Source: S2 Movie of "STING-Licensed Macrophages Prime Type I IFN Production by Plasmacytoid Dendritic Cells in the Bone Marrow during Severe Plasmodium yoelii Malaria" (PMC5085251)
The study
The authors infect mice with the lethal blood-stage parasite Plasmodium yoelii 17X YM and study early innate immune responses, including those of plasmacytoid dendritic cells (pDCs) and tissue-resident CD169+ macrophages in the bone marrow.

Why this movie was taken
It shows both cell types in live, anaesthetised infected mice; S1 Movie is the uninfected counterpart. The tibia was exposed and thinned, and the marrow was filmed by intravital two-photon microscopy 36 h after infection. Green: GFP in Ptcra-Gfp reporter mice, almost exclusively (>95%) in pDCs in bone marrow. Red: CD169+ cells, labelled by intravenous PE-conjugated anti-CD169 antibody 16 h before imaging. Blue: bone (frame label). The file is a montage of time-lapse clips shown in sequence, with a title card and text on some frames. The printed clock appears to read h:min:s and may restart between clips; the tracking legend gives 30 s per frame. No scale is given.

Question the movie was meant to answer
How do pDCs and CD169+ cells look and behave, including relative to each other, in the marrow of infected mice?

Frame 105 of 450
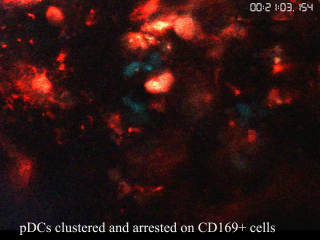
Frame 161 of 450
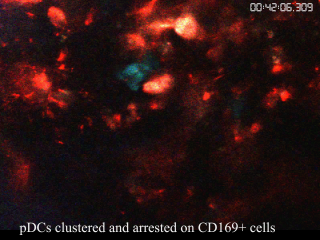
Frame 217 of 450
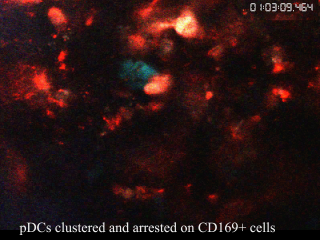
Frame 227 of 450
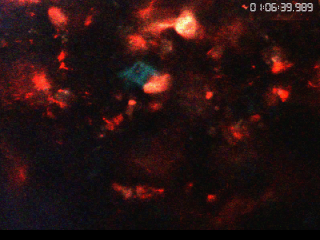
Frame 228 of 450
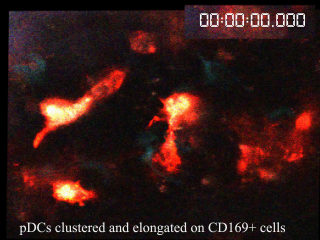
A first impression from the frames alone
Small CD169-labelled bodies move with the pDCs while large macrophages stay still. Seen: at about 30-34 min a small strongly labelled body sits under the lower pDC. By 39-42 min it, or a similar one, lies nearer the macrophage. At 49 min two bright bodies lie close to the macrophage, and at 66 min one compact body with a dimmer tail lies just below the cluster. Large CD169+ bodies barely move over the same time. Inference: these could be macrophage pieces carried on or in an unlabelled motile cell, antibody taken up by another phagocyte, or a macrophage process pushing toward the cluster. Macrophage fragments attached to other marrow cells are known from work on dissociated tissue. If such transfer occurs in vivo, some 'CD169+ contacts' would be with carrier cells. Identity between time points is not secure.

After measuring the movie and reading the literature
Small macrophage-labelled bodies creep through infected marrow
In one clip of malaria-infected mouse marrow, a few small bodies carrying the macrophage label move while the large labelled macrophages stay still, but they are not coupled to the plasmacytoid dendritic cells, and the movie cannot show whether another cell carries them or they are macrophage processes.

The claim had three parts: small CD169-labelled bodies move, they move with the plasmacytoid dendritic cells (pDCs), and they may be macrophage pieces carried by another cell. The first holds, the second fails, and the third cannot be tested here.

Small bodies do move. In the first clip, 5 of 162 red tracks shifted more than 8 pixels against a median of 1.9. The body in question left the edge of a fragment group at about 31 min and was followed for 22 detections over 13-14 pixels. A second object elsewhere moved 13.4 pixels early in the clip, with no pDC in view. Meanwhile nearby red structures stayed within about one pixel, drift was under two, and the macrophage's apparent area was flat from 30 to 60 min. Drift or a slowly shifting focal plane does not account for the movement well.

Coupling to the pDC does not survive a clean test. On the 18 secure steps the correlation is -0.04 (p=0.55), the pDC edge retreated more than twice as far, and the gap doubled. They went the same way in one event, and that is all.

My first reading also overstated the journey. The red front just below the cluster at 50 min traces back to a second body that appeared at about 44 min on the side of a deeper red structure, so the smooth band in the kymograph is a relay. The compact body at 65-67 min is a further new appearance.

What the bodies are remains open. Splitting and regrouping puncta beside a dim rounded form, with no clear bridge for most of the run, favours cargo on an unlabelled cell. The chain toward the deeper structure, and the second body's origin there, favours an extending macrophage process. I put these at 42% and 38%. No phagocyte label, membrane reporter or full volume is available to decide.

Neither other movie repeats it clearly: 0 of 13 naive and at most 1 of 4 flagged tracks in the other infected movie look like a free travelling body. No infection effect can be claimed.

The paper already reports increased PE-positive debris and reads it as macrophage death, without describing movement; Figure 7's still is from another clip. The nearest known work found CD169+ blebs on other lymph-node cells, mainly in suspensions, and live imaging there had not shown acquisition. What is left as new is modest: a few labelled bodies moving in living infected marrow, carrier unknown.

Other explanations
(1) An extending or rearranging CD169+ macrophage process with a dim or out-of-plane connection (about 38%). For: a red chain toward the deeper body at (154,106) at 45-48 min (bridge minimum 41-62), a similar chain by eye near 58-62 min, and the second body first appearing at (140,104). Against: no clear bridge at 34-44 min; the deeper body does not move.
(2) A small, weakly labelled motile CD169+ cell (about 12%). For: bright head plus dim rear, also at frames 221-227. Against: the object breaks into several bodies.
(3) A fixed oblique structure crossing the plane through z drift (about 5%). Against: flat macrophage area and static neighbours during the run.
(4) Passive pulling by the retracting pDC, or flow into the vacated space (about 3%). Against: r=-0.04, widening gap.
Duplicate frames and xy drift are excluded as causes.

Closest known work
PMC3365896 (Gray 2012, passages opened) is nearest: CD169+ blebs from lymph-node macrophages are acquired by lymphocytes and CD11c-high cells. Same: small CD169+ material away from macrophages. Differs: lymph node, mainly suspensions; real-time imaging with CD169 antibody had not shown acquisition by migrating lymphocytes, and preparation artefact was favoured. That counts against assuming transfer in tissue.
PMC9648966 (eLife 2022, passages opened): same model; macrophage loss between 30 and 36 h; CD169+ macrophages 'sessile' by MSD in naive and infected mice; no moving debris in passages found.
PMC5085251 (source, passages opened): PE+ debris.
Left as new: only that a few small labelled bodies move in living infected marrow. A recalled paper on macrophage fragmentation during marrow isolation (Millard and colleagues) was not found and is untested.

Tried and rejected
Coupling to the pDC: rejected on secure steps (r=-0.04, p=0.55). A single body travelling 26-28 px to the macrophage by 50 min: my earlier reading, withdrawn, because the front traces to a second body. An infection effect: tracks over 8 px were 5/162 (S2 clip 1), 5/117 (clip 2), 0/19 (clip 3), 13/673 (S1), and 4/144 (S3), and viewing does not make this a fair comparison. Clip 2's uncorrected movers were mostly drift. The (111,176) track: my first strip missed it; a centred strip shows it moving. Colour ratios did not identify a carrier. No scale on the movie, so no micron speeds.

